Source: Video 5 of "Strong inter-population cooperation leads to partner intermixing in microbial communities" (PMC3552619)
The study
The authors use simulations and experiments to ask how the ecological interaction between two microbial populations affects their spatial arrangement as a community grows on a surface. The experiments include pairs of engineered, non-mating, fluorescent strains of budding yeast (Saccharomyces cerevisiae).

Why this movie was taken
It follows the obligatory cooperative pair. The red strain (DsRed) overproduces adenine and requires lysine; the green strain (YFP) overproduces lysine and requires adenine. They were spread uniformly at 1:1, 500 cells/mm2 in total, on minimal-medium agarose lacking both nutrients. Top-view time-lapse fluorescence, 10x objective, 30 °C, both channels overlaid. The movie starts roughly 300 h into the experiment, after red microcolonies have formed; the printed clock runs from 292.0 to 385.0 h. Each channel was normalised to the same maximum at different times, so brightness does not directly report cell number. Blank frames are when the dish was removed to sample replicate communities. Scale bar 100 µm.

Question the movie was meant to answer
How are the two strains arranged relative to each other, seen from above, as the community grows?

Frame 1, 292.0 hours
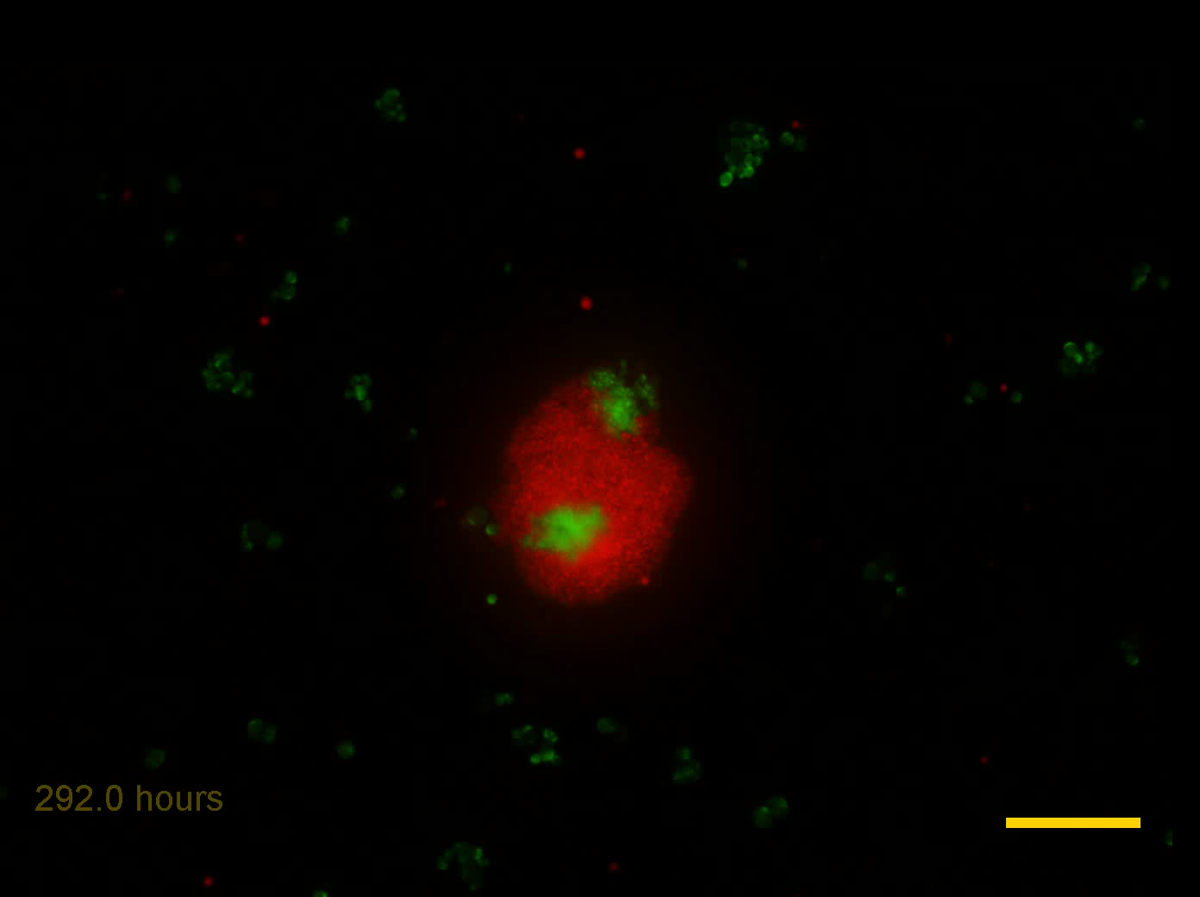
The system is two yeast strains that can grow only by feeding each other. The DsRed strain needs lysine and overproduces adenine, while the YFP strain needs adenine and overproduces lysine. The agarose supplies neither nutrient, so each cell depends on what its partner releases and what diffuses to it. Because budding yeast don't swim, daughters stay where they are born or get pushed by neighbours, and local feeding should shape the community. The movie asks whether mutual dependence makes the strains intermix or leaves them in separate sectors.

At 292 h, growth is concentrated in one joint community. DsRed cells have built a microcolony roughly 140 by 170 µm, too dense to resolve individual cells and probably several layers thick. Two YFP patches sit within its outline, one in the interior and one at the edge, so the partners are already in direct contact, although a top view cannot show which lies above.

Away from it, DsRed cells remain as isolated specks, consistent with lysine starvation, whereas YFP cells form clumps of a few to perhaps twenty. Those clumps have evidently divided some, probably on stored adenine or on purine released by DsRed cells; in later work on a closely related pair, live lysine-starved cells released it, mainly as hypoxanthine (PMC6402699). The microcolony probably succeeded because lysine-releasing neighbours were close by.

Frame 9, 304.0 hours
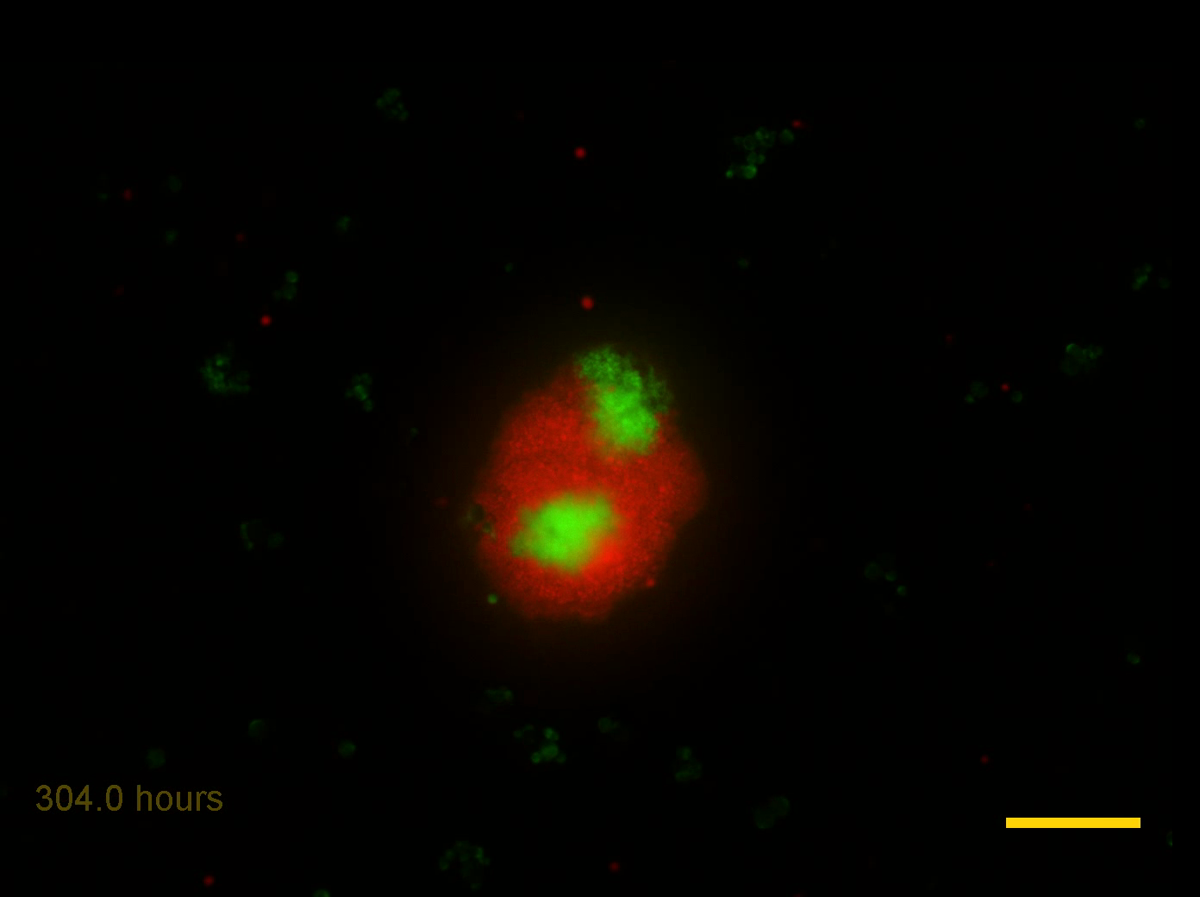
Both partners are growing where they touch, which is what reciprocal feeding should produce. The two YFP patches enlarge and fill in, mostly after about 298 h, and the interior one widens from about 55 to 75 µm. The edge patch is densest and brightest on the side facing the DsRed cells and extends inward over their territory, while its outer fringe stays looser, as expected if adenine comes from the DsRed mass.

The DsRed colony spreads more modestly, to roughly 170 µm across, and its front reaches a small YFP clump at its flank. Lysine from the expanding YFP cells probably sustains this growth. YFP daughters remain in coherent patches, some probably piling over DsRed cells, though the top view cannot confirm layering.

Distant YFP clumps and lone DsRed cells do not expand, so any adenine or lysine reaching them is apparently too little for visible growth. The clumps' dimming may only reflect normalisation to the brightening patches.

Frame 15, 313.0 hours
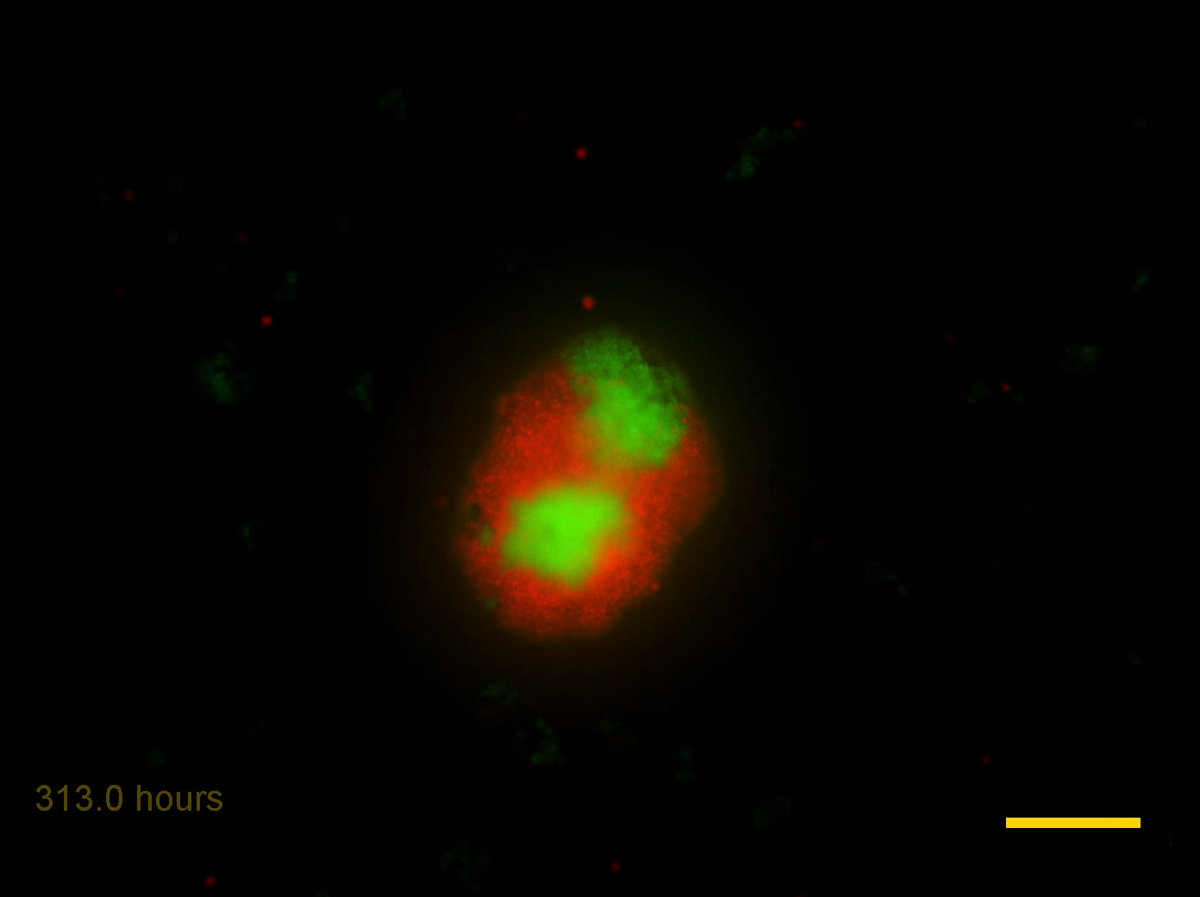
Mutual feeding now drives steady expansion of the whole community, from roughly 170 by 205 to 195 by 230 µm in 9 h. The YFP patches grow proportionally faster: the interior one widens from about 80 to 95 µm, and the edge patch spreads both outward and inward over DsRed territory. The visible DsRed corridor between them narrows from about 25 to 10 µm, yet each patch stays coherent. YFP cells therefore appear to overlap the DsRed mass by clonal growth and pushing rather than by scattering. Their blurrier, brighter inner regions suggest piling upward out of focus, with adenine probably supplied from beneath.

DsRed cells advance around the small YFP clump at the flank and reach a nearby YFP cell, but neither visibly expands. A lone DsRed cell also remains a speck although the edge patch is now only about 20 µm away. Proximity alone is not yet enough; these cells may be dead, slow to recover or still underfed.

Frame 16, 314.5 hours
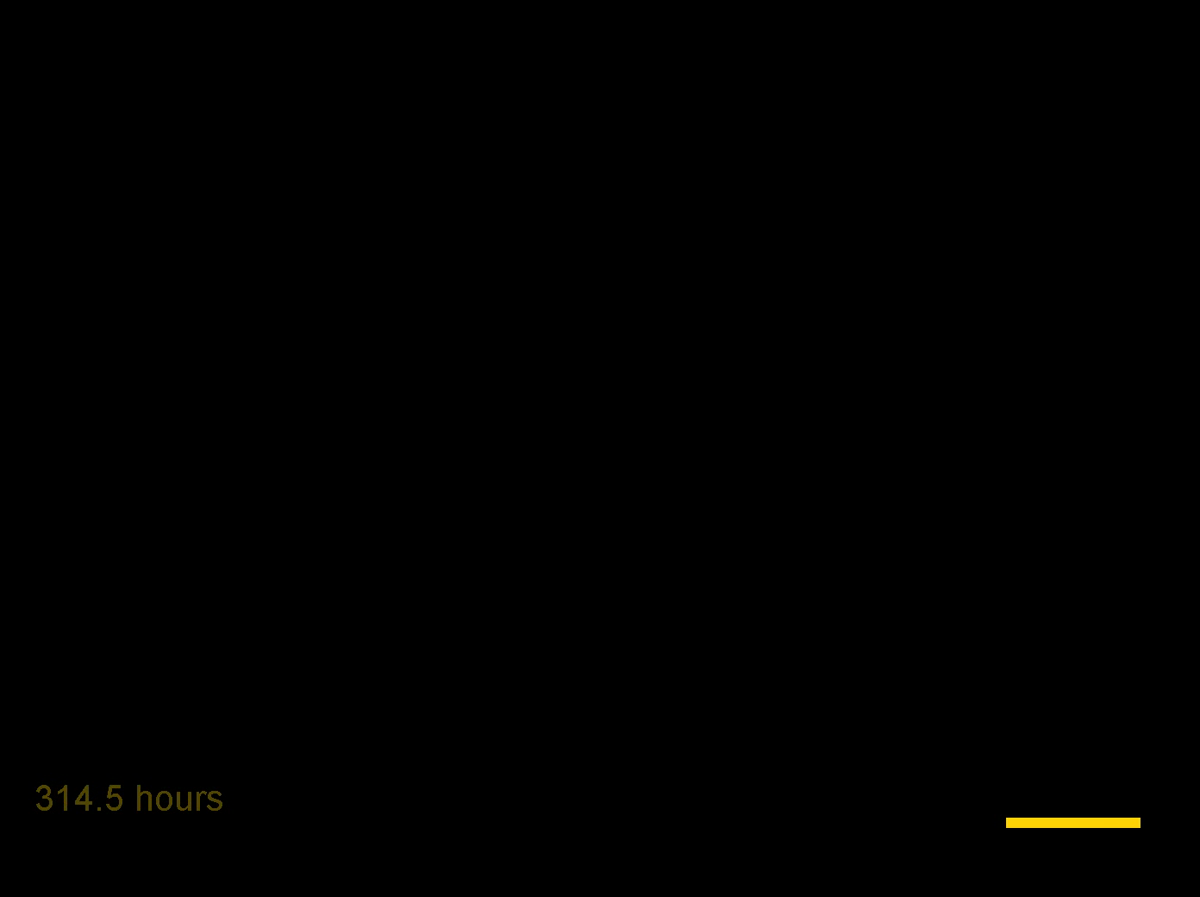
The community was not observed at 314.5 h, so this frame says nothing about either strain. Both the DsRed and YFP signals vanish completely and together, from the dense microcolony and from the distant clumps and lone cells alike. Death or loss of fluorescent protein would not clear every cell of both strains within 1.5 h, so this is one of the blanks left when the dish was removed to sample replicate communities.

The cells probably kept exchanging lysine and adenine and growing while off the microscope, perhaps a little more slowly if the dish cooled below 30 °C. At the pace seen up to 313 h, 1.5 h would add only a few micrometres to the community's width. When imaging resumes, any growth should be judged against the 313 h arrangement, allowing for a possible shift in position or focus after the dish is replaced.

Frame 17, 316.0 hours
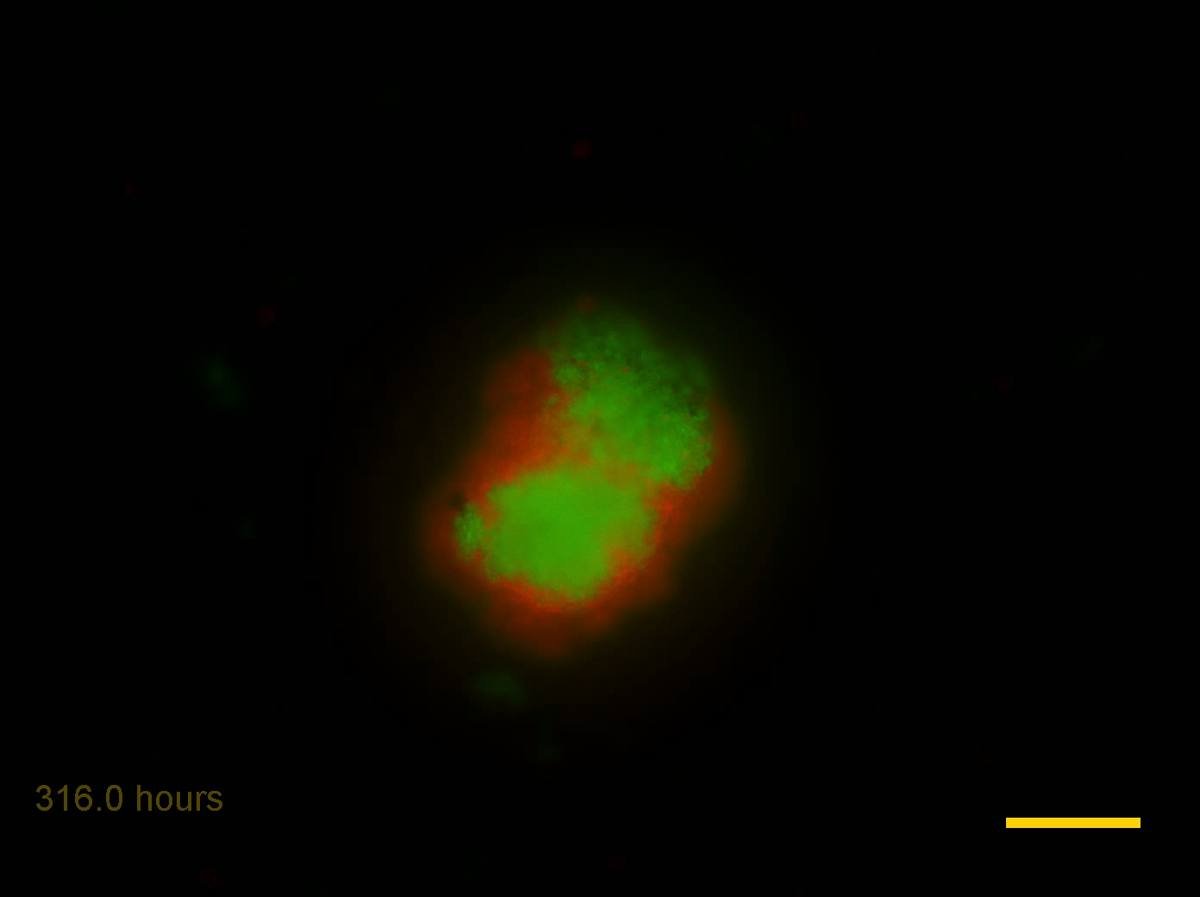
The community kept its two-patch layout while out of view, and it is at least as large as before, so reciprocal feeding probably continued through the interruption. The outline now spans roughly 235 by 265 µm, but refocusing has blurred its rim, so that probably overstates 3 h of growth since 313 h.

The interior YFP patch now appears about 130 µm across and nearly touches the flank clump, while YFP signal bridges the DsRed corridor toward the edge patch. That is about 35 µm wider in 3 h, after only about 15 µm in the previous 9 h, so much of the gain probably comes from focusing higher, where more YFP cells lie, and from rescaled channels. The edge patch's blurred fringe also reaches the lone DsRed speck that lay about 20 µm off.

The new focus hints at layering: YFP cells in the edge patch and flank clump are nearly resolved, while the DsRed rim and distant clumps on the agarose are blurred. The focal plane is therefore probably above the agarose, with YFP cells over DsRed cells. The flank clump may have been lifted by DsRed cells growing beneath it, though a top view cannot prove this. Distant cells still show no clear expansion.

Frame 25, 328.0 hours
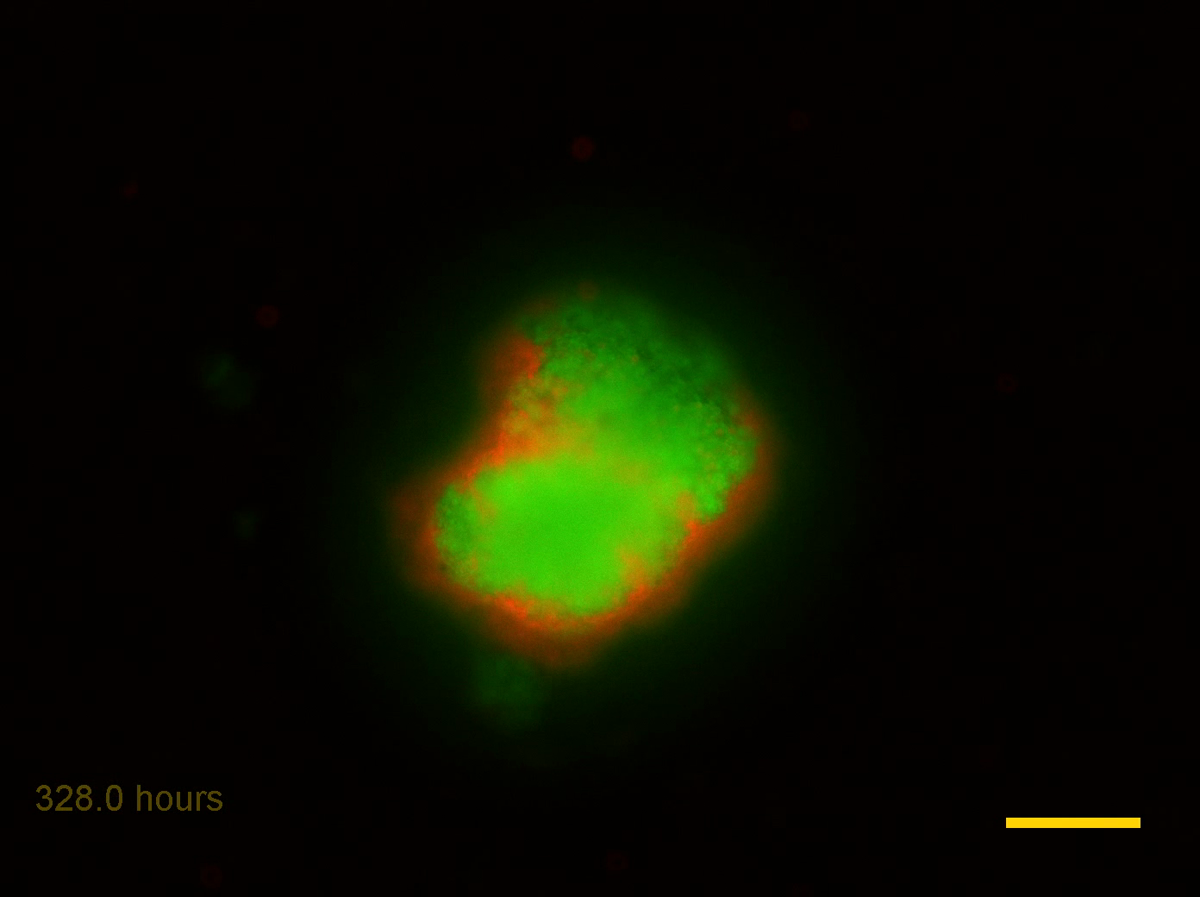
Mutual feeding continues, and the YFP patches now merge into a nearly continuous cap bordered by DsRed cells around much of the community. The outline grows steadily to about 285 by 290 µm, while the interior YFP patch joins both the edge patch and the flank clump. That clump, static until 313 h, has widened from about 20 to 30 µm, so its cells were viable and were probably underfed or slow to recover.

The edge patch advances about 35 µm on the side bordered by DsRed cells but only about 15 µm on its DsRed-free outer side, as expected if adenine comes from nearby DsRed cells. The lone DsRed cell there is carried outward about 10 µm and stays single, direct evidence of pushing.

DsRed signal persists at the rim and mixes with YFP signal in the remaining corridor. This fits YFP cells spreading over DsRed cells, though intermixing would look similar. The YFP clump below the community roughly triples in area as the DsRed front closes the last 10 to 20 µm to it. A clump farther off, equally defocused, enlarges far less, so this is growth rather than blur, and it probably began on adenine diffusing ahead of the front.

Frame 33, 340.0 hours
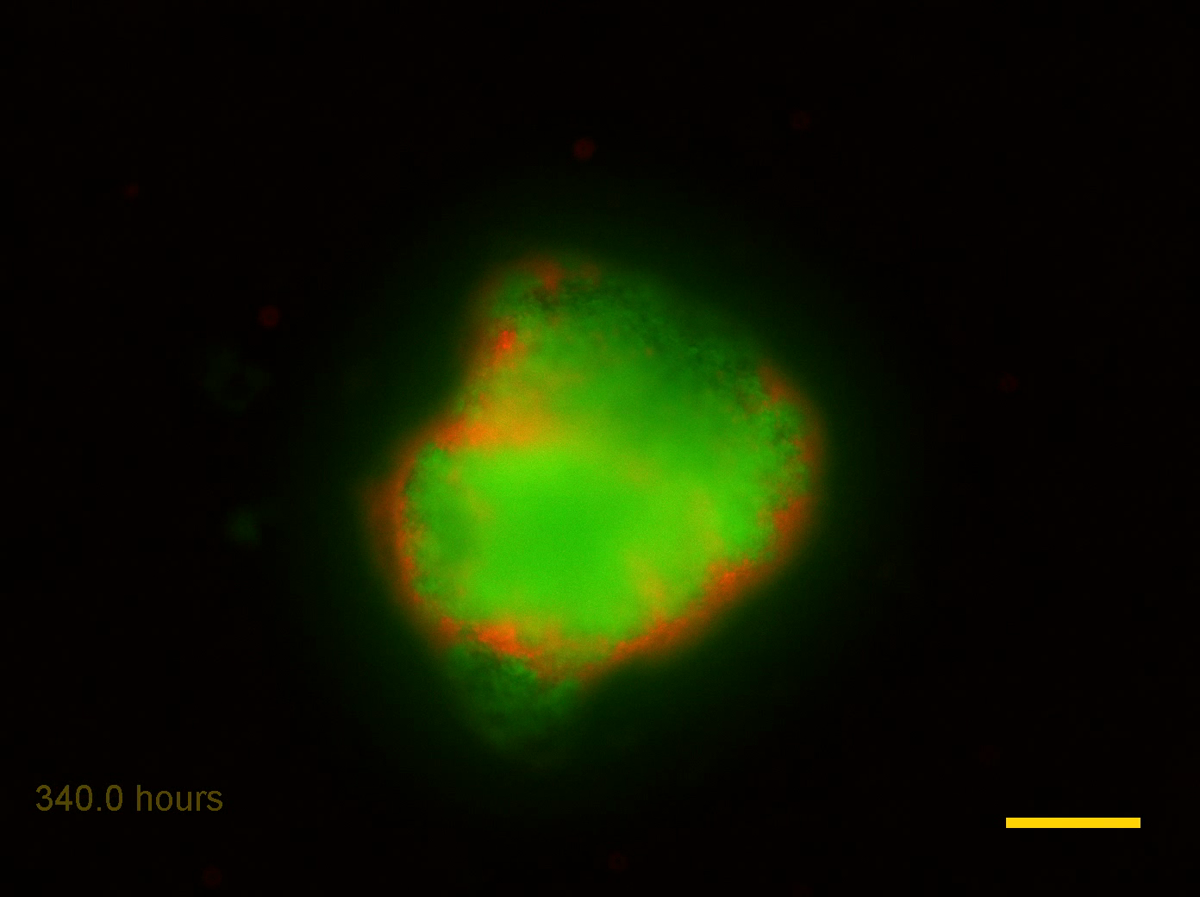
Mutual feeding keeps the whole community expanding steadily, to about 335 by 320 µm excluding the YFP clump below it. That clump keeps growing, from roughly 50 to 100 µm wide, as the DsRed front presses against it.

Contact is not required, however. A small YFP clump of a few cells off one flank grows from about 20 to 25 µm wide and brightens about threefold, although the community's edge is still roughly 110 to 85 µm away. A larger clump nearby does not brighten. Adenine therefore probably diffuses far enough to feed a few cells that have little local competition.

The YFP cap gains on the DsRed margin along the lower side, where the exposed rim narrows from about 40 to 25 µm, yet DsRed cells keep advancing at the outer edge, probably fed lysine by the cap. A new DsRed patch spreads from the neighbouring margin to the top of the edge patch; the lone DsRed cell beside it remains a separate single spot, carried about 13 µm farther out. The edge patch's largely DsRed-free outer side still lags behind.

The crisper, grainier DsRed rim probably has grown up toward the focal plane, although focus also shifts. Interior DsRed streaks persist among YFP cells, so the top view shows partial mixing rather than clean sectors.

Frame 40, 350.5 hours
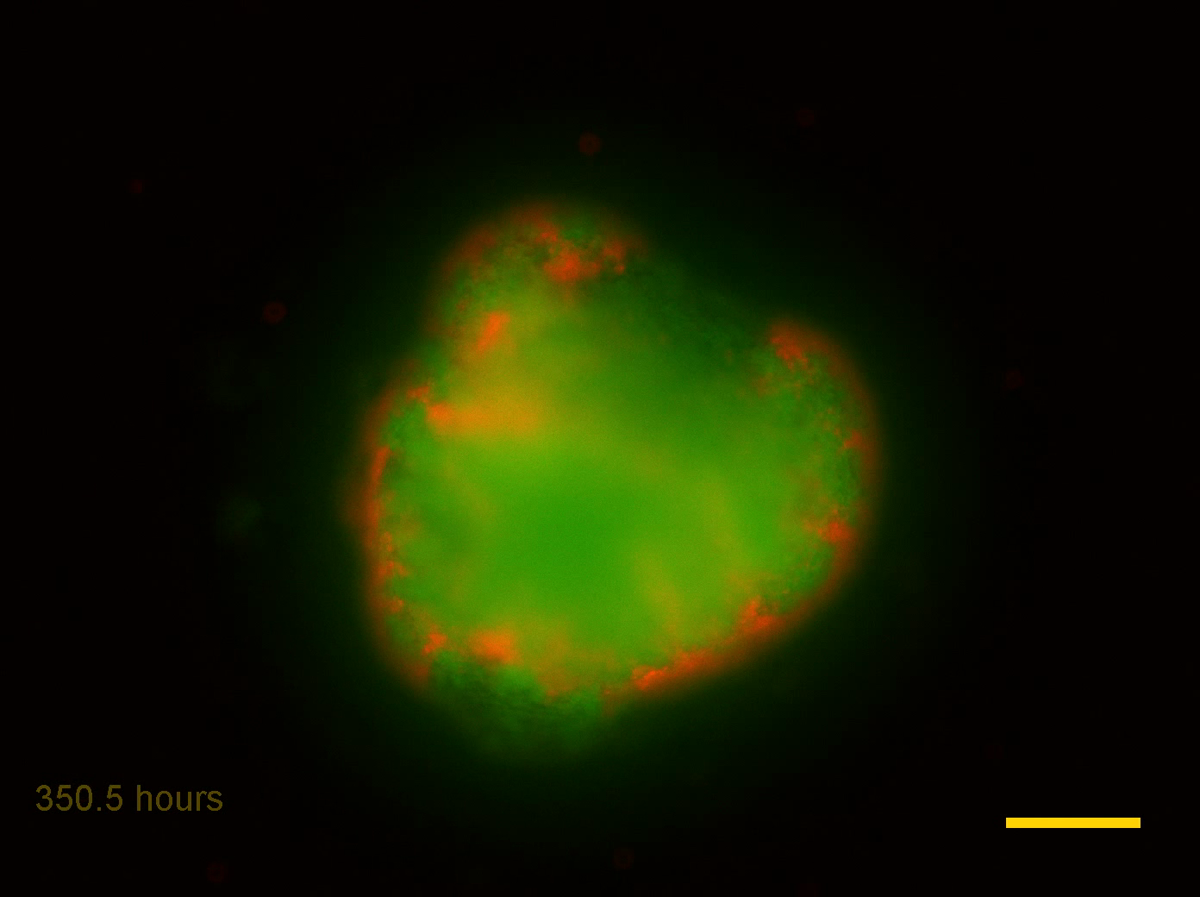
Expansion now depends on where the partners sit together. Mutual feeding widens the community from about 335 by 320 to 390 by 375 µm, excluding the lower YFP clump. The two margins carrying both strains push out by about 35 to 40 µm, while the largely DsRed-free stretch of YFP cells between them advances only about 10 µm and becomes a notch. YFP cells there are probably adenine-limited, since they are many and nearly all their supply must diffuse from the flanks or from DsRed cells hidden below.

The lower YFP clump behaves similarly: it broadens along its DsRed contact while its far edge moves only about 10 µm, and the advancing community engulfs it. The small detached YFP clump off the flank, with few competitors, widens from about 25 to 35 µm before the front arrives.

The DsRed rim gradually breaks into clusters separated by YFP cells, and DsRed patches spread across the upper lobe. The formerly lone DsRed cell there brightens and widens into a small hook-shaped cluster that joins them, so it has probably divided, although neighbours pushed into it would look similar. Local clonal growth and pushing, with lysine supplied by adjacent YFP cells, probably produce this finer mixing. The YFP dimming at 350.5 h is abrupt and includes distant clumps, so it probably reflects normalisation rather than cell loss.

